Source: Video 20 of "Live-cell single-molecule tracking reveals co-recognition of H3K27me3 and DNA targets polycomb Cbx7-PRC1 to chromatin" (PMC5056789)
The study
The authors label individual Cbx proteins (Cbx2/4/6/7/8, possible chromatin-targeting subunits of the Polycomb complex PRC1) in living mouse embryonic stem cells and follow their motion in cells of different genotypes. Eed is a core subunit of PRC2, the enzyme complex that makes the histone mark H3K27me3.

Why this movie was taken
It is the add-back condition. The cells are Eed knockout mES cells into which YFP-Eed and HaloTag-Cbx8 were stably integrated. HaloTag-Cbx8 is sparsely labelled with the dye JF549, so small bright spots are taken as single molecules; the green is probably a display colour, as JF549 was excited at 552 nm, and YFP-Eed is not described as a channel here. Single panel, inclined (HILO) illumination, single focal plane, so molecules can leave focus; dye also photobleaches. 300 frames, 30 ms each without gaps, clock 0 to 8970 ms. Scale bar 2 µm. No nuclear outline is drawn.

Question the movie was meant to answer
How do individual Cbx8 molecules move in these cells, and what share of them is stationary or mobile?

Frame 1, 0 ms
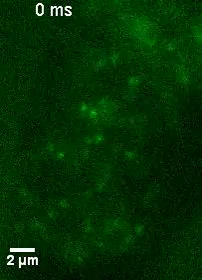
In these mouse embryonic stem cells, individual Cbx8 molecules are probably dividing their time between searching the nucleus and holding onto chromatin. Cbx8 is one of the interchangeable Cbx subunits of PRC1, a complex that compacts chromatin and helps keep developmental genes silent. From other work, PRC2 writes H3K27me3, and Eed both stabilises PRC2 and reads the mark to stimulate further methylation. The Cbx chromodomain can bind that mark, although Cbx proteins also contact DNA and other partners. These knockout cells have regained Eed as YFP-Eed, so the movie probes how Cbx8 behaves once PRC2 should be working again; the mark itself is not imaged.

At the start, roughly a dozen compact JF549 spots, several in close pairs, are scattered among fainter, broader patches. The compact spots are probably single Cbx8 molecules that moved little during this exposure, as chromatin-bound ones would. A protein diffusing at a few µm²/s would travel about half a micrometre in 30 ms and smear, so the haze may include mobile Cbx8, but also molecules out of focus or in neighbouring cells. One frame cannot separate bound from mobile: the test is which spots hold position in the next frames.

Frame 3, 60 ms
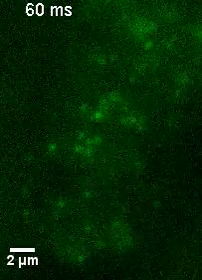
Cbx8 molecules now separate into ones that stay put and ones that move or vanish within a single exposure, so both behaviours probably coexist in these Eed-restored cells. In the lower central pair, both molecules stay within about 0.2 to 0.3 µm of where they began through all three frames, as does one fainter molecule farther down, consistent with chromatin binding.

In the upper pair, one molecule holds its place for a frame and then dims sharply. Its partner's spot shifts about 0.4 µm in the first 30 ms, then stays. Chromatin jiggle alone rarely carries a bound protein that far so fast, so this may be a mobile molecule that paused, or a second molecule replacing the first.

Several isolated compact spots disappear after the first frame, weakening my earlier reading that compactness suggests binding. They could have diffused away, left focus, blinked or bleached. New spots gather beneath the lower pair, and this crowding makes linking uncertain. Sixty milliseconds cannot give the stationary share.

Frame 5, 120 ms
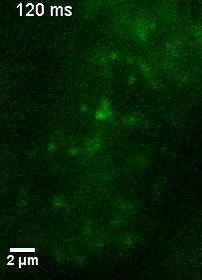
Some Cbx8 molecules keep their hold, probably on chromatin, while others are caught only in passing, so the split seen earlier persists. In the central pair, the brighter molecule has drifted only about 0.2 µm over these 60 ms and its fainter neighbour hardly at all. The fainter one has now been lit at its place for five exposures, and the brighter one for four since its early shift. Free diffusion would rarely allow either, though both holds could still be brief on the scale of specific chromatin binding. The brighter spot's swelling and the short streak beside it at 120 ms suggest a second molecule arriving, not one molecule changing.

To their right, a smear over a micron long at 60 ms tightens to a compact spot at 90 ms, then fades at nearly the same place. This could be a mobile Cbx8 pausing for about one exposure, or crossing the focal plane. The gathering below the pair blurs within one frame, so it was probably a chance encounter rather than a lasting Polycomb cluster.

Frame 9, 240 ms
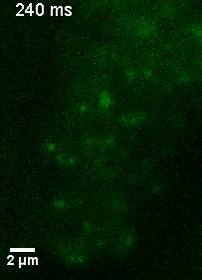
Cbx8 molecules now show longer stops, which strengthens the case that some are held on chromatin. To the left of where the bright central molecule sat, its fainter partner stays in place through 240 ms; it nearly disappears at 180 ms and returns at the same spot, so it may have blinked or left focus briefly, or been replaced. A molecule farther left also barely shifts across all five exposures.

The bright central molecule holds within about 0.2 µm until 180 ms, then fades and is gone by 240 ms. Unbinding, leaving focus and bleaching all fit, so its disappearance does not time release. The streak above it was visible alongside it and now persists as a broad spot, supporting a second molecule that arrived and became confined.

The signal to the right keeps recurring as a diffuse patch, so my one-exposure pause was too simple: one Cbx8 may be moving locally, or several passing through. Elsewhere, spots last only one frame, consistent with a mobile fraction.

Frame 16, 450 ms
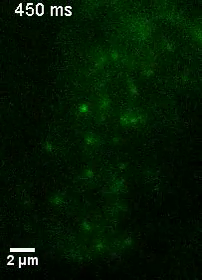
Several Cbx8 molecules now hold position for at least 210 ms, the clearest sign so far of a chromatin-bound population in these Eed-restored cells. The former fainter partner of the central pair stays within about 0.1 µm, as it has since the first frame, and is the sharpest spot by 450 ms, probably because it lies closer to focus. The molecule to its lower left shifts only about 0.2 µm. It blurs in the single exposure at 300 ms and is sharp again at 330 ms, so blinking or a brief focus change fits better than replacement. These holds cannot show whether binding depends on H3K27me3.

The broad spot beside the central molecule also stays, fading by 450 ms. The elongated signal to its right keeps its place and roughly 2 µm length, so my earlier "passing through" reading now looks less likely; neighbouring slow molecules or out-of-focus signal fit better.

Above it, a spot that sharpens at 270 ms moves about 0.4 µm by 300 ms; later signals there wander and streak, consistent with mobile Cbx8, although several molecules may contribute.

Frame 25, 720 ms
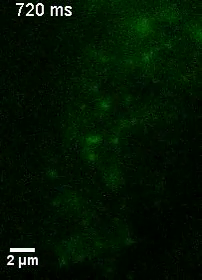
Cbx8 keeps its longest hold so far, and the brief dark gaps within it look more like dye blinking than the protein letting go. The molecule left over from the central pair stays within about 0.1 µm through 690 ms, except at 510 ms, when it nearly disappears for one exposure and returns to the same spot by 540 ms. It is nearly dark again at 720 ms, but after the earlier gap this cannot be read as release. If it is one molecule, it has held for about 0.7 s since the movie began, as a chromatin-bound protein could.

Others also hold: a faint molecule to its lower right keeps its place throughout, and two neighbours higher up stay until 690 ms. The molecule to its lower left, by contrast, shifts about 0.3 µm and is lost by 540 ms, through release, bleaching or leaving focus.

The elongated signal to the right fades, tightens to one compact spot at its right end for 600 and 630 ms, then has two parts at 660 ms. This supports several slow molecules. The broad central signal also briefly looks double, so my single confined arrival may be two molecules. Below, signal blurs and re-forms near one site, by focus change, rebinding or replacement.

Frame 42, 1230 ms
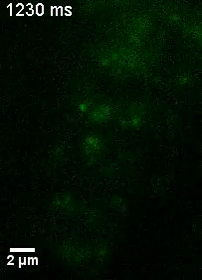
Cbx8 still occupies the left site that was dark at 720 ms, so that gap was not its release. It is lit again at 750 ms, dark for single exposures at 780 and 870 ms, and otherwise stays within about 0.1 µm to 1230 ms. A new molecule would have to land on the same roughly 100 nm patch within 30 to 60 ms each time, so one chromatin-bound molecule with a blinking dye fits better, though rapid rebinding cannot be excluded.

Two molecules toward the top, about 0.9 µm apart, keep recurring. The right one holds its place and is brightest near 1080 ms, while the left one strays by 0.3 to 0.4 µm around 1050 to 1140 ms. Both are still lit at 1230 ms, the left one weakly.

Below the left site, where the original lower pair sat, a broad signal stays within 0.2 to 0.3 µm, dimming at 900 ms and recovering, which fits a locally confined group or successive visitors better than one rigidly held molecule. The broad signal to the right of the left site is weaker and less regular.

Others are more mobile or brief: one beside the lower signal shifts about 0.5 µm by 810 ms, pauses, and is gone by 960 ms. Repeated site use could reflect Polycomb-rich chromatin, but that is a guess.

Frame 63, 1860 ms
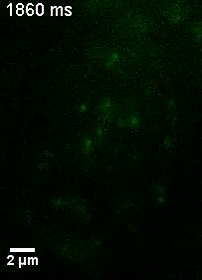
Cbx8 has now occupied its left site for almost 1.9 s since the first frame, with dark gaps of only one exposure, which strengthens the case for a chromatin-bound population. It dims from about 1380 to 1590 ms without leaving and is bright again at the same spot by 1620 ms; blinking or small shifts in depth fit. The molecule to the right also stays within about 0.2 µm, with a weaker neighbour. Below the left site, the broad signal tightens to a compact molecule that keeps within about 0.2 µm from 1590 to 1860 ms. Far below, a fainter one recurs in place from 1320 to 1800 ms, then is gone.

In the upper pair, the right molecule stays put while its partner creeps about 0.5 µm by 1440 ms and then holds at the new place. That is slow for free Cbx8, so its chromatin may have moved, or another molecule may have bound nearby.

Other Cbx8 is looser: the central signal right of the left site shifts about 0.7 µm by 1440 ms, tightens, nearly vanishes at 1740 ms and returns, suggesting local motion or exchange. A compact molecule at lower right appears by 1800 ms and lies about 0.5 µm away at 1860 ms. Persistent sites are easiest to follow, so they overstate the bound share.

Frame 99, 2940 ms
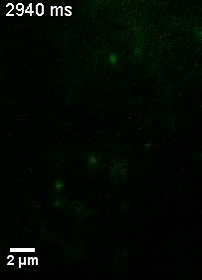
Cbx8's left site goes dark abruptly here after about 2.4 s of occupancy. At 2310 ms its signal jumps to more than twice its previous level, stays high for four exposures without moving or changing width, and is gone in a single exposure at 2430 ms. A second Cbx8 joining the same chromatin patch could explain the jump, but two molecules would rarely bleach or unbind in the same 30 ms. A brightness change in one dye before it bleached is at least as likely.

The compact molecule below the left site, held within about 0.1 to 0.2 µm, is last clear at 2640 ms, and the one to the right at 2580 ms. The three losses spread over more than 200 ms while the upper molecule stays lit, so separate bleaching or release fits better than one focus change.

The upper molecule remains at its place to 2940 ms. Its partner, held about 0.7 µm away, is last resolved around 2370 ms and gone by 2400 ms. About 1.9 µm to the right of the upper molecule, another Cbx8 site is faintly but repeatedly lit from about 2070 ms. A faint lower-left site keeps recurring. The central signal spreads, nearly vanishes and is gone by 2760 ms, consistent with loose confinement or exchange. A compact molecule appears to its upper right at 2760 ms, too briefly to call specific binding.

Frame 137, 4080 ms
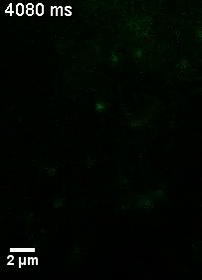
Cbx8 keeps two fixed upper sites occupied while its other visits are short, as expected for a bound population beside a mobile one. The upper molecule stays within about 0.2 µm from 2940 to 4080 ms, apart from blurring at 3120 ms and fading at 3510 ms. About 1.9 µm to its right, a weaker molecule is also compact and in place in nearly every exposure. At 3510 ms a broad flare about 0.4 µm from it swamps the area, but the weak molecule is still there afterwards. The flare was therefore probably a passing or out-of-focus Cbx8, and I would not call it a Polycomb body.

The faint lower-left site is still occupied at 4080 ms. Its dips do not coincide with those of the upper site: the lower site is clear when the upper blurs and nearly absent at 3330 ms when the upper sharpens. That argues against whole-field focus drift here and favours blinking, local axial motion or exchange.

The central molecule and the lower site's upper neighbour are gone by 3120 ms. Later smears over a micron long, at 3690 and 4080 ms, fit mobile Cbx8. Fewer spots now probably reflect bleaching more than loss of binding.

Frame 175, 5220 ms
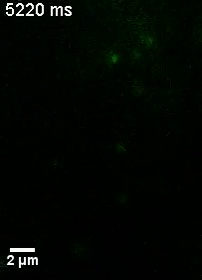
Two upper Cbx8 sites stay occupied throughout, most likely by chromatin-bound molecules, while other Cbx8 moves between unrelated places or leaves within a few exposures. The long-lived upper molecule remains within about 0.1 to 0.2 µm to 5220 ms. Its site has been lit since at least 1440 ms with dark gaps no longer than one exposure, about 3.8 s in all, although exchange could hide in it. The weaker molecule to its right is still at its place to 5220 ms, about 3 s after it first became visible.

Near 5190 ms the upper molecule brightens without moving, through better focus or a second Cbx8 arriving. By 5220 ms the right molecule is dimmer while a neighbour beyond it brightens, which argues against shared focus loss; bleaching, release or local axial motion fit.

Another Cbx8 appears about 0.8 µm below the long-lived one only around 4650 ms. A spot farther down shifts about 1 µm by 4260 ms, is still there at 4350 ms and is gone from there by 4440 ms, consistent with a mobile molecule that paused, or with replacement. The faint lower-left site is lost after 4650 ms.

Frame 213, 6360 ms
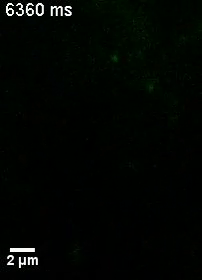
Cbx8 holds its long-lived upper site without a lasting break, probably on chromatin, and a second lasting stop is forming about 4 µm away. The upper molecule stays within about 0.1 to 0.2 µm to 6360 ms, so this site has been lit for about 4.9 s. Its brightness varies about twofold, low from 5550 to 5670 ms and high again at 5760 and 6210 ms, with near-dark single exposures at 6120 and 6240 ms. One bound molecule that blinks or shifts slightly in depth explains this.

The site to its right is lit until 5760 ms, dark from 5790 to about 5910 ms, then refills, broadly at 6030 ms. Blinking, defocus or a new arrival could explain the return. The neighbour that brightened at 5220 ms shifts about 0.5 µm by 5400 ms and is gone by 5610 ms, so it was not stably bound.

Below and to the right, a bright Cbx8 wanders over about 0.4 µm from 5760 to 5880 ms and disappears at 5910 ms. From about 6000 ms a weaker compact signal about 0.5 µm away recurs at one place in most exposures and is bright at 6330 and 6360 ms. The wandering molecule may have settled there, or a different one may have bound.

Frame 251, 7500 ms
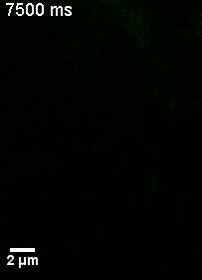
Cbx8's most stable site goes dark late in this interval after about 5.9 s of occupancy, best explained by chromatin binding followed by dye bleaching or release. The long-lived upper molecule stays within about 0.1 to 0.2 µm until 7380 ms, dimming at 6930 and from 7020 to 7140 ms and recovering. At 7410 ms it vanishes in one exposure and stays dark to 7500 ms. No gap since 1440 ms lasted more than one exposure, so this looks like true loss of the label or molecule. The weak site about 1.9 µm to its right fades out by about 6600 ms.

About 4 µm below and to the right, Cbx8 stays lit at the site first seen near 6000 ms. It keeps within about 0.2 µm in nearly every exposure from 6360 to 7380 ms, with brief gaps such as 6780 and 7260 ms, and remains faintly visible after the upper molecule has gone. It now looks like another bound molecule rather than repeated visits. It is weak when the upper site is bright at 6540 ms and strong when the upper fades at 6930 ms, arguing against shared focus drift.

A broad neighbour appears only at 6750 ms, consistent with mobile Cbx8. With so few lit molecules left, bleaching increasingly hides both populations.

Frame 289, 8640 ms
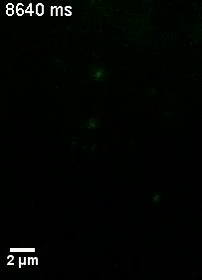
Cbx8 keeps using a few fixed sites, probably bound to chromatin, while fresh molecules enter view, so the cells still hold unbleached Cbx8. In the upper right, the molecule about 4 µm from the former long-lived site is now the steadiest. It stays within about 0.2 µm in nearly every exposure to 8640 ms, flares at 8490 ms, and brings this site to about 2.6 s of occupancy. The long-lived site itself stays dark throughout, which supports bleaching or release rather than another dip. A neighbour about 2 µm from the steady molecule is bright at 8040 and 8070 ms and then fades.

Low in the central region, a molecule barely visible at 7500 and 7680 ms is lost at 7890 ms, becomes clear at 8250 and 8460 ms, and weakens by 8640 ms, always within about 0.2 µm. One molecule blinking or shifting in depth fits, as do successive arrivals.

By 8640 ms three brighter spots stand out. The lower-right one has held within about 0.25 µm since 8490 ms, long enough to suggest brief binding. The upper one lies about 0.9 µm from a diffuse 8460 ms signal, so it may be a mobile Cbx8 slowing down or a separate arrival. The middle one is new. Diffusion into focus or dye recovery could explain such arrivals.

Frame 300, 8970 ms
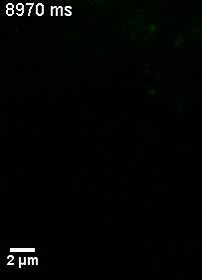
Cbx8 ends the movie still showing both behaviours: one site keeps its molecule, probably on chromatin, while most recent arrivals move or leave quickly. In the upper right, the steady molecule stays within about 0.2 µm in every exposure from 8640 to 8970 ms. Its site has been used, with brief gaps, since about 6000 ms, close to 3 s, although replacement remains possible. The older long-lived site, about 4 µm away, is still dark.

None of the three brighter arrivals is stably held to the end. The upper one is gone by 8670 ms. The middle one lies about 0.8 µm away at 8670 ms, closer again at 8700 ms, and is gone soon after, as a mobile molecule would be. The lower-right one, held for about 150 ms, vanishes by 8670 ms. Signal about 0.5 µm from its place appears at 8850 and 8880 ms and again at 8940 ms, so it may have moved, blinked or been followed by another Cbx8. Near the top, Cbx8 appears broadly at 8820 ms and again about 0.7 µm away at 8970 ms.

This movie supports coexisting bound and mobile Cbx8, but bleaching and focal loss prevent a stationary share being read by eye. Eed's effect needs comparison with knockout and wild-type tracks.

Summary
In these Eed-restored stem cells, Cbx8 probably alternates between searching the nucleus and holding chromatin, where PRC1 helps keep developmental genes silent. PRC2 should be restored too, but the movie shows neither its activity nor H3K27me3.

At 0 ms about a dozen compact Cbx8 spots are lit. Many vanish or shift by 0.4 µm or more within one or two exposures, while others stay within 0.1 to 0.2 µm. A site left of centre is lit from 0 to 2400 ms with one-exposure gaps, more than doubles in brightness for its last four exposures, and is gone at 2430 ms. Two neighbours are lost over the next 200 ms or so. An upper site is lit, with longer gaps early on, from the first frames, and from 1440 to 7380 ms with no gap longer than one exposure. A weaker site about 1.9 µm to its right lasts from about 2070 to 6600 ms, with one longer gap near 5850 ms. A last one, about 4 µm from the upper site, is used from about 6000 ms to the end.

The lit population thins, probably mainly by bleaching, though brief arrivals continue to 8970 ms.

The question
Partly. Cbx8 shows at least two behaviours: long stops, probably on chromatin, and fast motion or one-exposure visits. The stops show best at the left site (450 and 1860 ms), the upper site (1860 and 6360 ms, dark at 8970 ms) and the end site (6360 and 8970 ms). Mobility shows as shifts of 0.4 to 1 µm between views, as at 0 to 30, 4080 to 4260 and 8640 to 8700 ms, though replacement can mimic some of these.

The stationary share cannot be read by eye, because held molecules are easier to see, while mobile ones blur, leave focus or bleach. The study's example movies fit the expected direction. In any 25 consecutive exposures sampled, sites lit at least 80% of the time number up to eight here and 3 to 11 for Cbx8 in wild-type cells, but at most one for Cbx8 in Eed-knockout cells. Free HaloTag-NLS gives one to three and histone H2A 7 to 21. These are single movies of different brightness, so they are a guide only. In other work on tagged PRC1 subunits in these cells, about a fifth of molecules were bound and bleaching capped the measured stops (PMC7873255).

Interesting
1. Cbx8's longest sites flicker off for single exposures and relight within about 0.1 to 0.2 µm. One blinking bound molecule is the simplest reading, but fast rebinding at Polycomb-rich chromatin would look similar. Confidence in blinking is moderate. Test with fixed-cell dye blinking controls, a second-colour Cbx8 label and an H3K27me3 marker.

2. The left site's signal jumps without moving or widening before it vanishes in one step. Two Cbx8 molecules on one chromatin patch could do this, but so could one dye changing brightness before bleaching. Confidence is low. Test by counting bleaching steps at held sites.

3. Some Cbx8 seems neither fixed nor free. The broad central signal wanders, doubles and dims near one place until about 2580 ms, and the upper site's partner creeps about 0.5 µm by 1440 ms and then holds until 2370 ms. It could be Cbx8 trapped in a moving chromatin domain or Polycomb condensate. Confidence is low, because replacement or defocused neighbours fit. Test with multi-plane tracking and a three-state motion model, with and without chromodomain mutations.

